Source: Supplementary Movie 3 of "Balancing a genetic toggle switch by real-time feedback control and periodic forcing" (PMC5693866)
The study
The authors put a two-gene switch on a plasmid in E. coli (K-12, fliA lacY acrA acrB deleted). LacI and TetR repress each other. IPTG relieves repression by LacI, aTc relieves repression by TetR. They change both inducers over time and follow single cells.

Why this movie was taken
It tests a fixed, repeating inducer schedule, with no feedback from the cells. Left: fluorescence overlay of cells in parallel narrow microfluidic chambers opening into a flow channel. Green is mEGFP, reporting TetR; red is mKate2, reporting LacI; yellow-orange is both. Cells were pre-grown with IPTG, intended to favour the green state. Bars at top give the current medium mix (IPTG, aTc, plain LB). Top right: GFP against RFP level (a.u.), dots being measured cells. Bottom right: inducer schedule, alternating 120 min of 0.5 mM IPTG and 30 min of 50 ng/ml aTc until about 15 h, then constant 0.25 mM IPTG with 20 ng/ml aTc. Clock runs 0 to 19 h 10 min, about 5 min per frame. Scale bar 10 µm.

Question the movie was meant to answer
How do the two reporters behave across the cells during alternating inducers, and after the alternation stops?

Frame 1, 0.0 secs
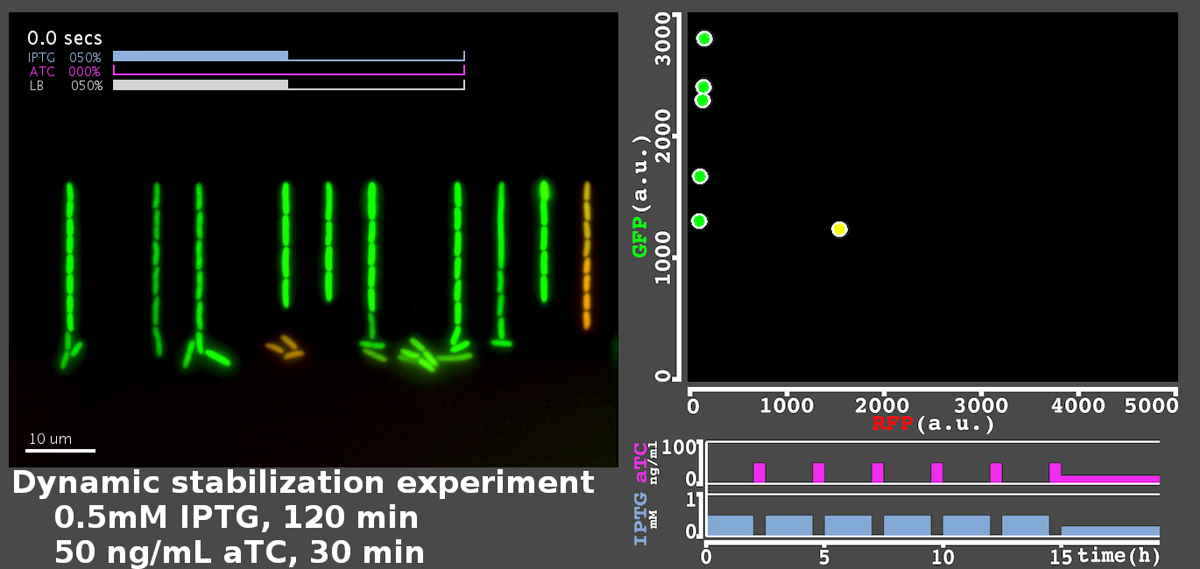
The system is a mutual-repression switch carried by growing *E. coli*. LacI shuts off *tetR* and TetR shuts off *lacI*, so whichever repressor dominates silences its rival and sustains itself. IPTG inactivates LacI and favours TetR (mEGFP); aTc inactivates TetR and favours LacI (mKate2). Repressors and reporters are probably lost mainly by dilution as cells grow, so a state is passed to daughters and takes generations to erase. Each dead-end chamber holds a file of dividing cells that pushes its descendants toward the flow channel. The alternating inducers will test whether pulses weaken each repressor in turn, too briefly for either to win, and so hold cells between the two states without feedback.

Now, in 0.5 mM IPTG without aTc, most cells are TetR-dominant: five of six measured cells have mKate2 near 100 and mEGFP from about 1,300 to 2,800. That spread may reflect plasmid copy number or growth differences. One whole file and a few cells at the chamber mouths carry both reporters (the sixth dot, about 1,500 mKate2 and 1,250 mEGFP). Within that file mKate2 is relatively stronger toward the mouth and weaker at the closed end. It is probably one lineage still diluting out LacI, with some cells further along than others, although a single frame cannot show its direction.

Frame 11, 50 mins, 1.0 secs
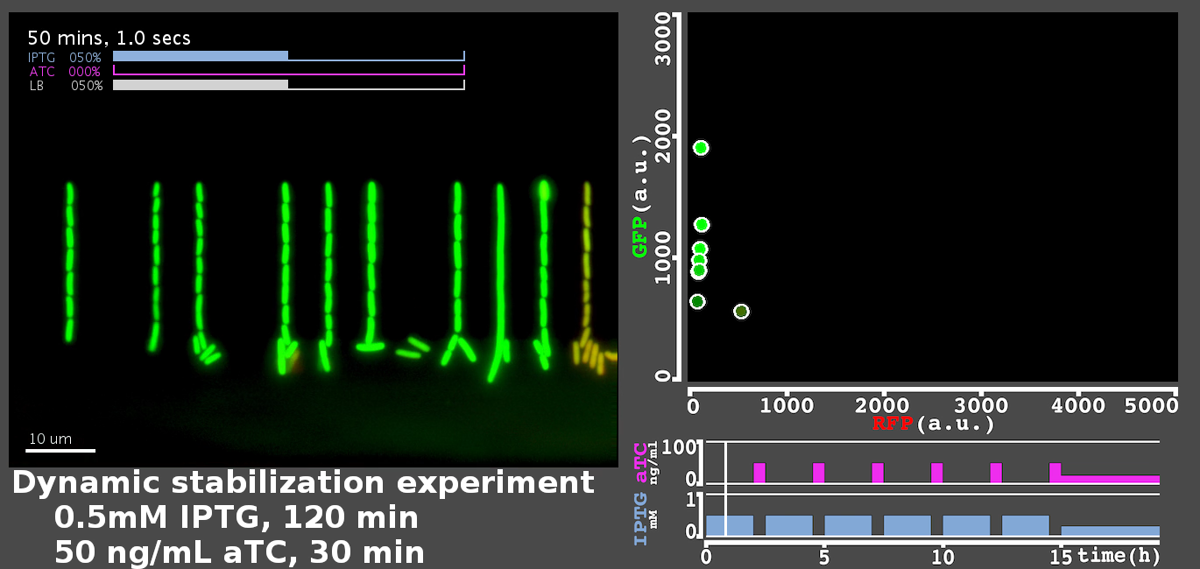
The two-reporter lineage is losing LacI, as the earlier note guessed. Its measured cell falls from about 1,500 to 530 in mKate2, and its file visibly shifts toward mEGFP. In the chamber the mKate2 fades more gently than the plotted value, by roughly a third. That fits stable protein diluted by growth while TetR keeps *lacI* off: the files already lengthen steadily, doubling every 35 to 40 min, and dividing cells keep spilling from the chambers.

Plotted mEGFP also falls, by about half in every cell followed throughout, including the two-reporter one (1,250 to 560). The cells themselves dim much less: the dimmest TetR-dominant file barely changes and the two-reporter file loses perhaps a fifth. Most of this fall is therefore probably in the measurement, and TetR has not collapsed. TetR-dominant cells stay near 100 in mKate2, so they are not switching. In the mixed cell mKate2 falls more than mEGFP, so the balance shifts toward TetR, as IPTG should favour.

One lineage, already led by an undivided cell about 13 µm long at the start, now fills its chamber with an apparently undivided filament of about 29 µm: growth continues while division is blocked, perhaps by stress or DNA damage.

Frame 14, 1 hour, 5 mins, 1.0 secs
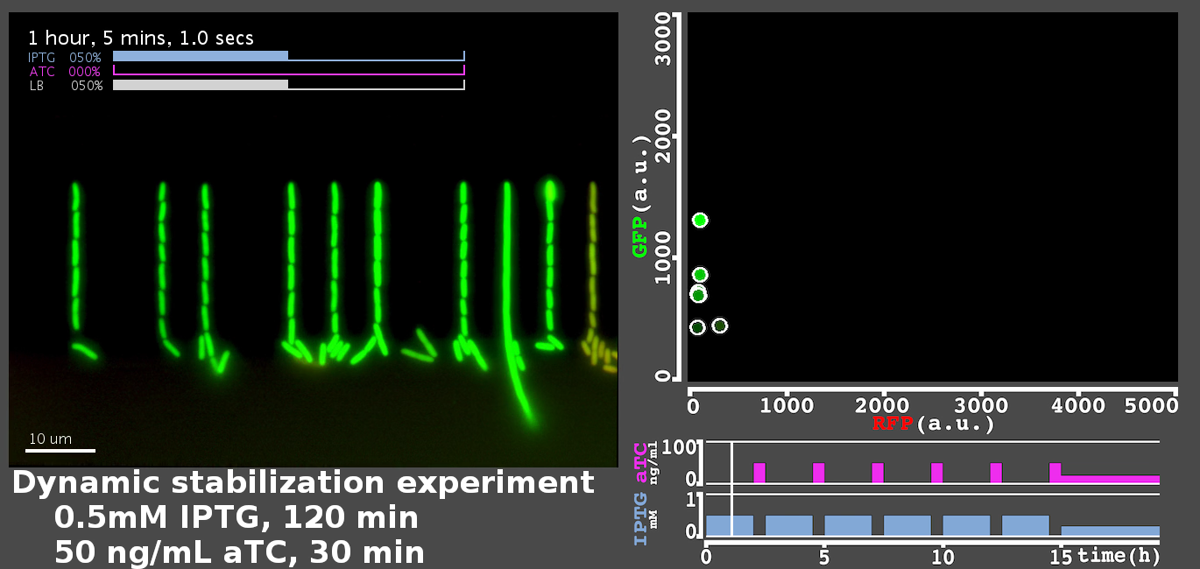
LacI keeps draining from the two-reporter lineage while the TetR-dominant state holds elsewhere. The lineage's measured cell drops from about 530 to 300 in mKate2 as its mEGFP levels off near 440, so the balance moves further toward TetR. Its file dims in mKate2 more gradually than the plotted value, roughly as dilution would give with one doubling every 35 to 40 min. This contrast is what continued *tetR* expression and little *lacI* synthesis would produce, and the remaining mKate2 is probably mostly inherited.

Plotted mEGFP keeps falling in every measured cell, but ever more slowly; the brightest goes from about 1,900 to 1,560, 1,400 and then 1,310. The dimmest TetR-dominant file, where brightness can be followed in the images, shows no matching loss, so TetR synthesis there is probably keeping up with dilution.

The filament lengthens by roughly a quarter, from about 29 to 36 µm, pushing its free end into the flow channel with no visible division. That pace is close to the growth of the dividing files, so its division is blocked while its elongation looks unimpaired.

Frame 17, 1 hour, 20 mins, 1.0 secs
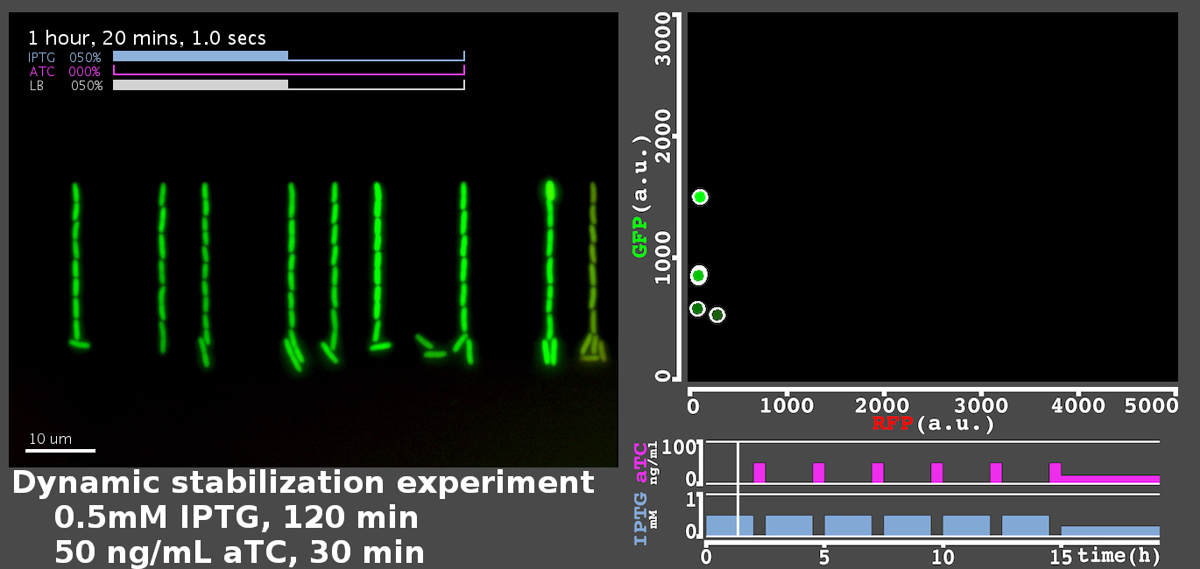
TetR dominance persists and the two-reporter lineage goes on losing LacI. From 1 h 10 min plotted mEGFP climbs in the brightest cell from about 1,310 to 1,500 and in the dimmest from about 430 to 580, under unchanged IPTG and with files still doubling every 35 to 40 min. The dimmest TetR-dominant file looks about equally bright throughout, so the earlier decline and this rise are probably largely a measurement excursion, and they are weak evidence for a dip and recovery of TetR itself.

The two-reporter cell also gains plotted mEGFP (about 440 to 530), while its plotted mKate2 stalls near 270 to 300. In the chamber its mKate2 keeps fading without a stall, about as fast as growth dilutes it, so nothing suggests that *lacI* has switched back on. TetR still gains on LacI, and no cell switches.

The filament reaches roughly 40 µm at 1 h 10 min, bending further into the channel, and is gone five minutes later, leaving its chamber empty. Flow probably dragged it out whole; lysis is possible, but no remnant is visible. Its lineage is lost through blocked division, not through the switch.

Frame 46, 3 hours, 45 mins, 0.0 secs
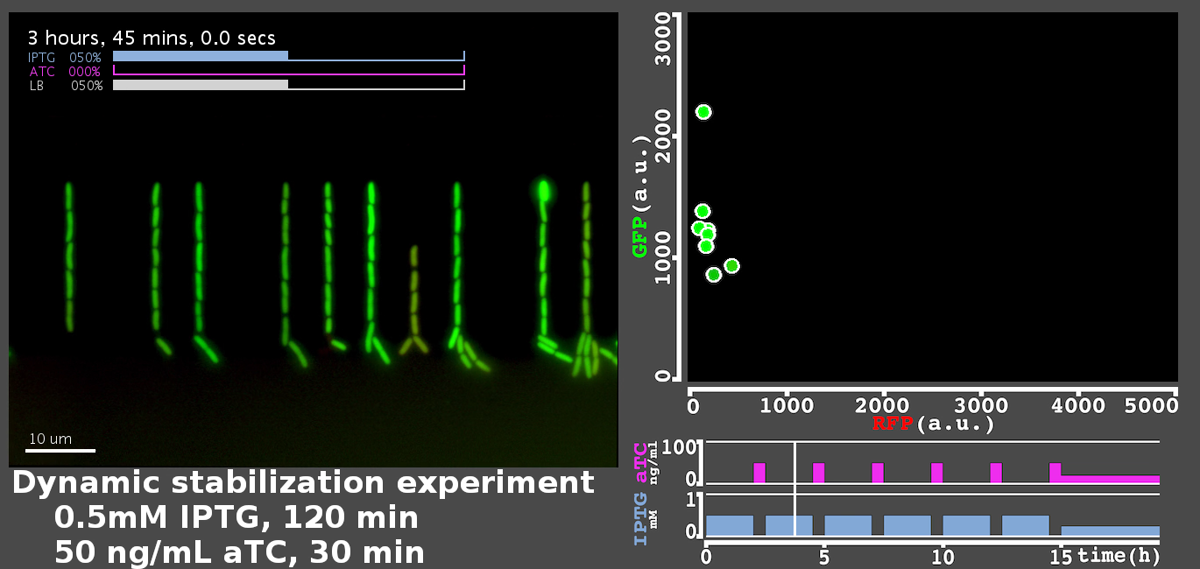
The first aTc pulse pushes the whole population toward LacI, and IPTG brings TetR back before any measured cell switches. In IPTG, the brightest cell climbs to about 2,100 mEGFP by 1 h 45 min. After the swap at 2 h, removing IPTG should free LacI to repress *tetR* while aTc disables TetR. mEGFP then roughly halves across the cells, bottoming near 530 to 1,030 at 2 h 55 min, after IPTG is back. By 3 h 45 min it is about 850 to 2,200.

mKate2 lags: the highest value drifts below 200 by 2 h 30 min, then rises to about 430 after aTc has gone. Slow mKate2 maturation and aTc lingering on TetR probably explain this; leftover *lacI* mRNA should matter little, since *E. coli* transcripts last only minutes on average (PMC4332155). Responses differ: most measured cells gain little, while several cells at the mouths carry both reporters.

Cells sitting at the mouth of a chamber that has been empty since the start grow into it, founding a file with both reporters. The filament's former chamber stays empty.

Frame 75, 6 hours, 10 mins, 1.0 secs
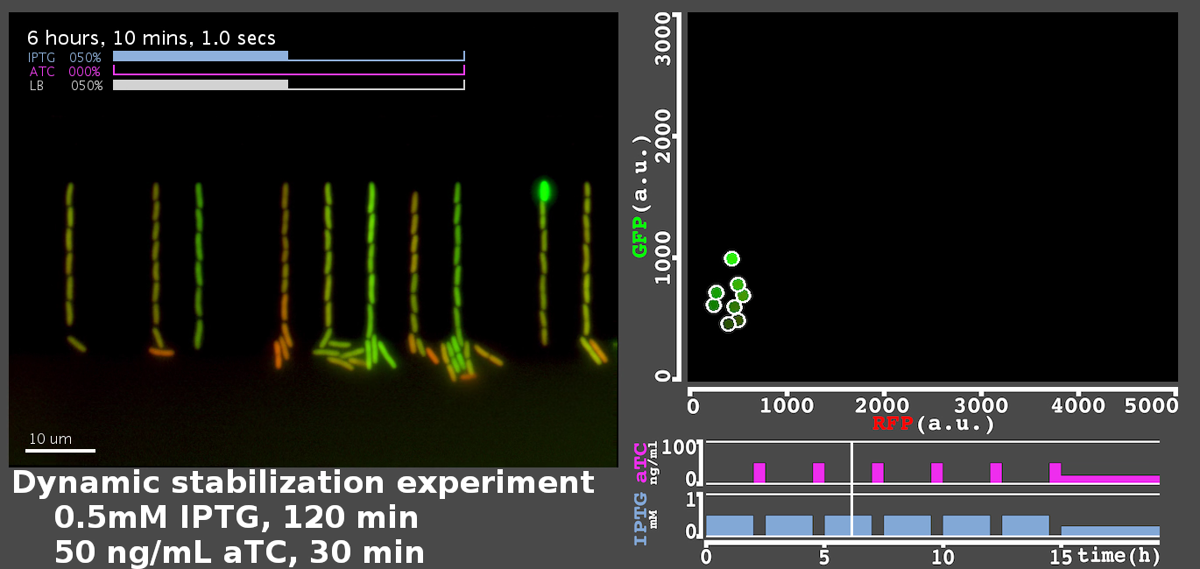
The second aTc pulse carries the population further toward LacI than the first, and TetR has not recovered by now. Before it, IPTG restores TetR dominance: the highest mKate2 value falls from about 430 to 250, while the brightest cell reaches about 2,600 in mEGFP. From the pulse at about 4 h 30 min, mEGFP falls and is still falling 70 min after IPTG returns (about 450 to 1,000 now), whereas the first dip ended within roughly half an hour.

mKate2 again rises mainly after aTc has gone, then slows near 230 to 550. Probably the deeper loss of TetR leaves *lacI* derepressed longer; aTc retained without AcrAB efflux could contribute. Growth is unlikely to be the reason, because the files lengthen as fast as before. Most measured cells are therefore mixed, though two keep lower mKate2, and cells at several mouths lean furthest toward LacI.

One swollen, non-dividing cell at a chamber's closed end, there since the start, stays intensely mEGFP-bright while the growing file beside it becomes mixed. It gains no mKate2 after the pulses, so it is probably not expressing either gene; its lasting glow shows that the TetR reporter itself is stable, which supports dilution as the main route of its loss in growing cells.

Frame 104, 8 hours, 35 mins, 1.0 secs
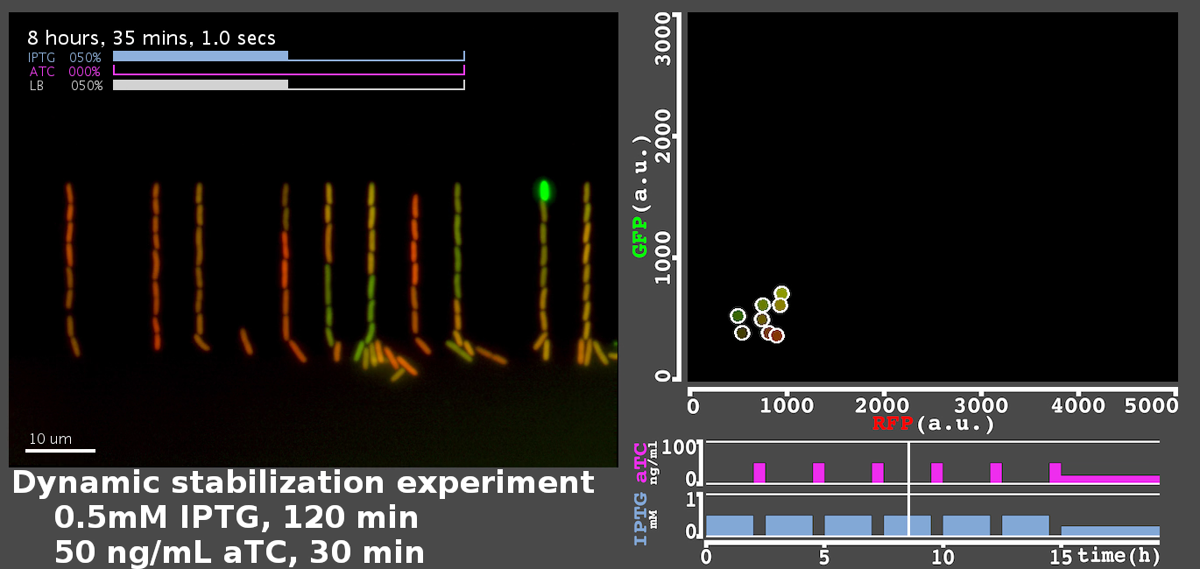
The third aTc pulse carries every measured cell further toward LacI because the preceding IPTG phase restored TetR only partly. After 6 h 10 min mEGFP recovers, but the brightest cell reaches only about 1,170 by 7 h, against about 2,600 before the second pulse. mKate2 falls to about 140–290 by 7 h 20 min.

The pulse at 7 h again acts with a delay: at 7 h 45 min mEGFP is falling while mKate2 has barely moved. mKate2 then climbs to about 480–950 by now, long after aTc has left, as mEGFP levels off near 360–710. The fixed cycle is therefore not yet balanced. Probably less TetR at pulse onset leaves *lacI* easier to derepress; retained aTc could add to this, while growth, still doubling every 35–40 min, does not change.

All measured cells shift together, so the shared inducers set the timing. Yet neighbours within some files differ in reporter balance, suggesting cell-level noise, perhaps in plasmid copy number. The swollen cell stays mEGFP-bright and undivided.

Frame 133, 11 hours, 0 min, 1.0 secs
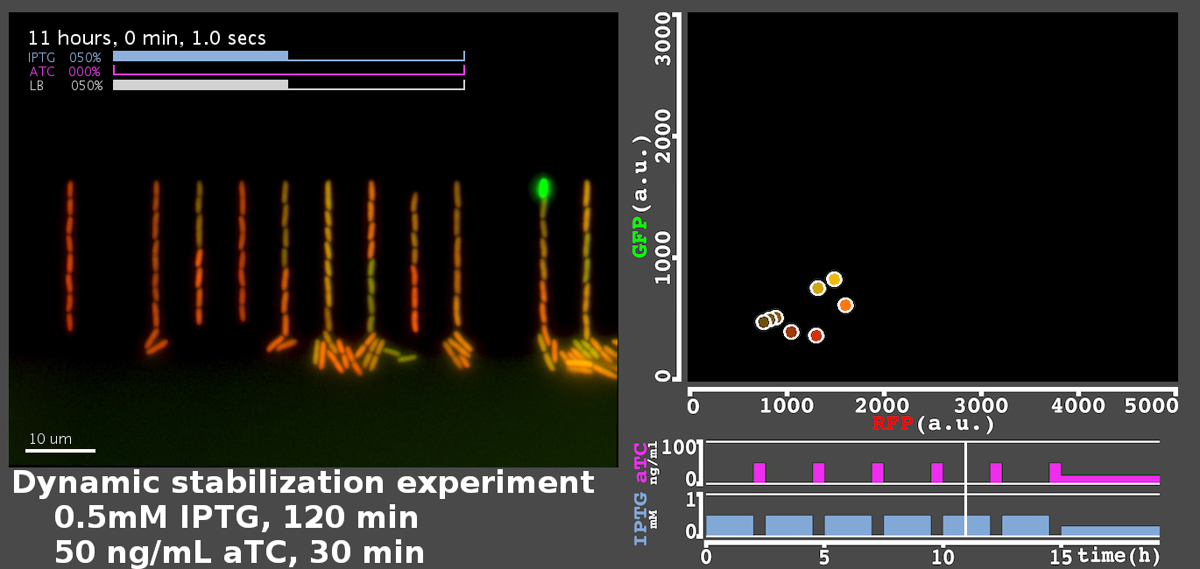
The fourth aTc pulse pushes *lacI* expression higher again, yet the cells keep TetR. In IPTG, highest mKate2 falls from about 950 to 460 by 9 h 50 min, while mEGFP recovers to only about 930 and the two dimmest cells stay near 370. After the pulse at 9 h 30 min, mKate2 reaches about 750–1,600 and is still rising an hour after IPTG returned; at that phase last cycle it was 480–950. mEGFP slips only to about 370–830, so the reporters no longer mirror each other. IPTG probably disables much of this new LacI, letting *tetR* expression persist: high mKate2 means LacI abundance, not commitment. The cells have not split into two groups, but the cycle is still drifting.

A cell left at the mouth of an empty chamber founds a file that roughly quadruples in length between 9 h 50 min and 11 h. That means doubling about every 35–40 min, the same pace as the established files now and in the first hours, so the drift comes from the switch or its inducers and not from slowing growth.

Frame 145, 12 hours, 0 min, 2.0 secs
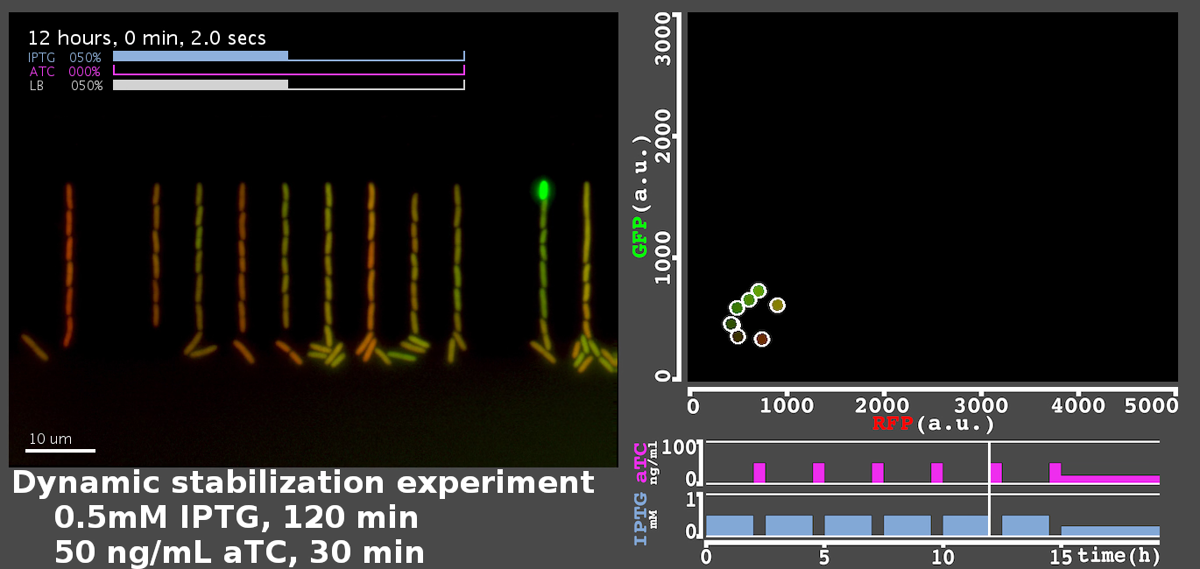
IPTG now reverses the LacI surge, but too late to clear it. mKate2 peaks around 11 h 10 min, about 70 min after IPTG returned, then falls from about 800–1,680 to 430–900. Late in this decline it halves every 35–40 min, about the growth estimate from the refilled chamber, so new *lacI* expression has probably nearly stopped and dilution does the rest. mEGFP stays near 340–750: holding steady while cells grow requires continued *tetR* expression. One cell climbs from about 440 to 590, but the two dimmest do not recover. Just before the fifth aTc pulse, LacI is higher than before the fourth, so the cycle is still drifting.

Two files become more uniform by expulsion. In one, a TetR-leaning group fills the half nearest the channel; in another, a LacI-rich group does. Within about 40 min, growth from the closed end pushes both groups out. Descent and position thus decide which reporter balance remains, without any switching.

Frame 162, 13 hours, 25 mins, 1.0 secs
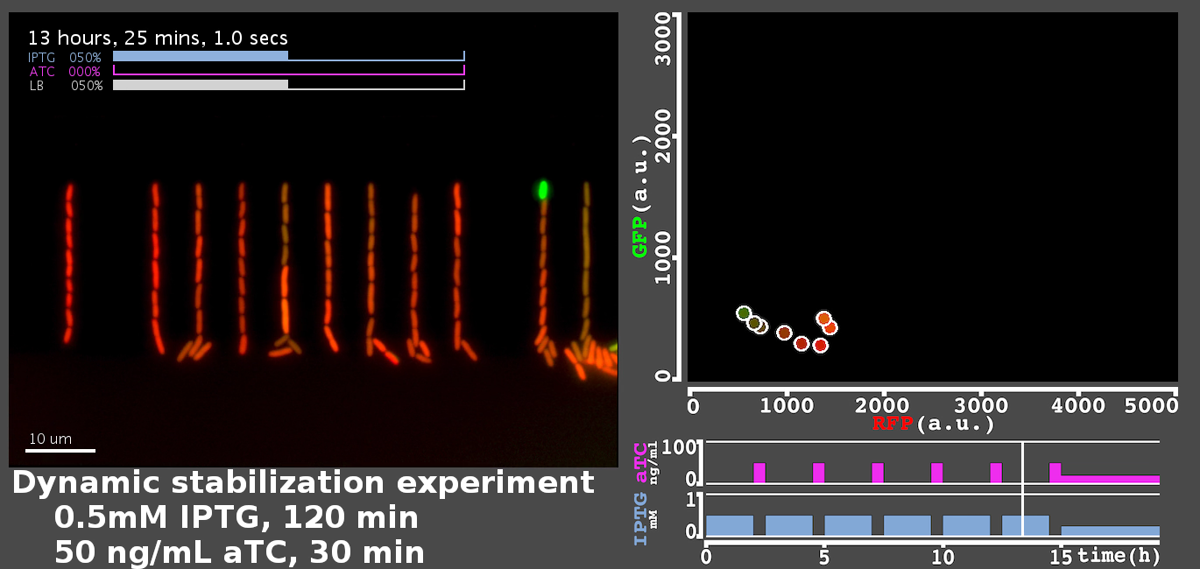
The fifth aTc pulse again raises LacI, but only after a long delay. During the pulse itself mKate2 keeps falling, to about 350–660, and mEGFP holds or edges up to about 370–750. After IPTG returns, mKate2 climbs to about 560–1,450 while mEGFP sinks to 280–550. Slowly maturing mKate2 probably accounts for part of the lag, with aTc still held by TetR perhaps prolonging expression; leftover *lacI* mRNA should add little, because *E. coli* transcripts last only minutes on average (PMC4332155).

The earlier reading of continuing drift needs qualifying: mKate2 is no higher than at this phase last cycle (750–1,600), although mEGFP is lower, so LacI peaks may be levelling off. Responses diverge: the three lowest-mKate2 cells have nearly plateaued over the last 15 min, while others still rise. This is graded variation, without two separate groups.

In one file, an elongated lineage is brighter than its neighbours first in mEGFP, then in mKate2, as growth carries it toward the mouth. Higher plasmid copy number could boost both genes, independently of switch state.

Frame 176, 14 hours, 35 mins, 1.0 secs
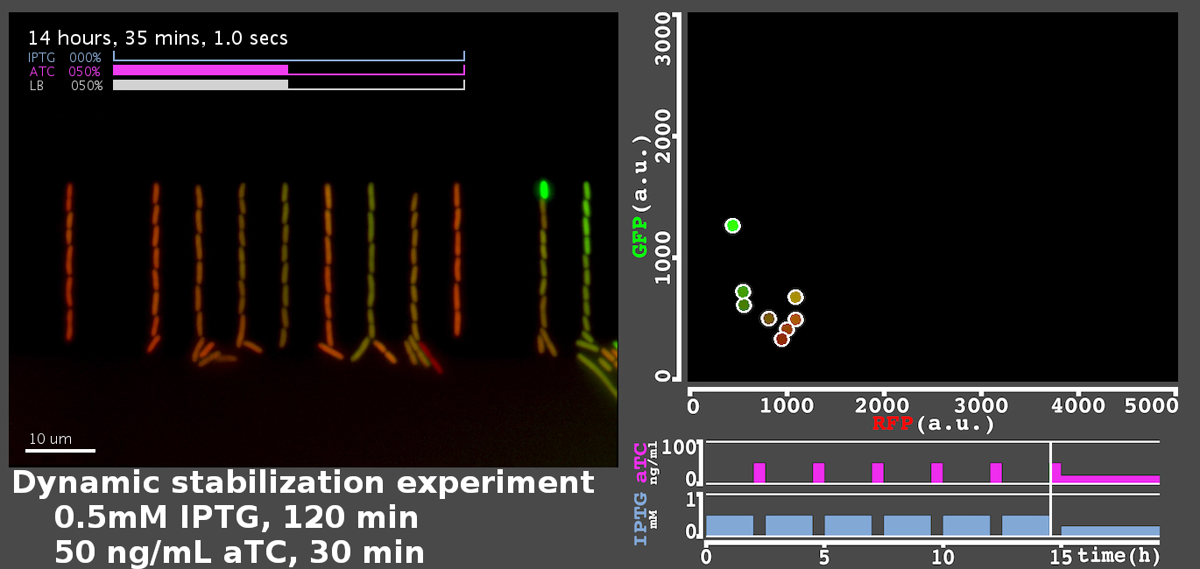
IPTG again reverses the LacI surge, but TetR recovers unevenly and the cells spread further apart. The highest mKate2 value peaks near 1,570 around 13 h 50 min, about 80 min after IPTG returned, then falls to about 1,090. That peak resembles last cycle's 1,680, supporting the idea that LacI peaks are levelling off.

One cell leads the return: its mEGFP climbs steadily from about 550 to 1,270 while its mKate2 slips to 440. It began with the lowest LacI, so IPTG probably left it less repressor to overcome, and recovering TetR then shut *lacI* down. Cells starting LacI-rich regain little mEGFP, the dimmest reaching only 340. This looks like feedback amplifying a small initial difference, but intermediates remain, so no clean split.

The leader probably sits in the end file, whose closed-end cells brighten most in mEGFP. That file also ejects an elongated cell into the channel, while its siblings persist. The sixth aTc pulse has only just begun, too recently to explain these trends.

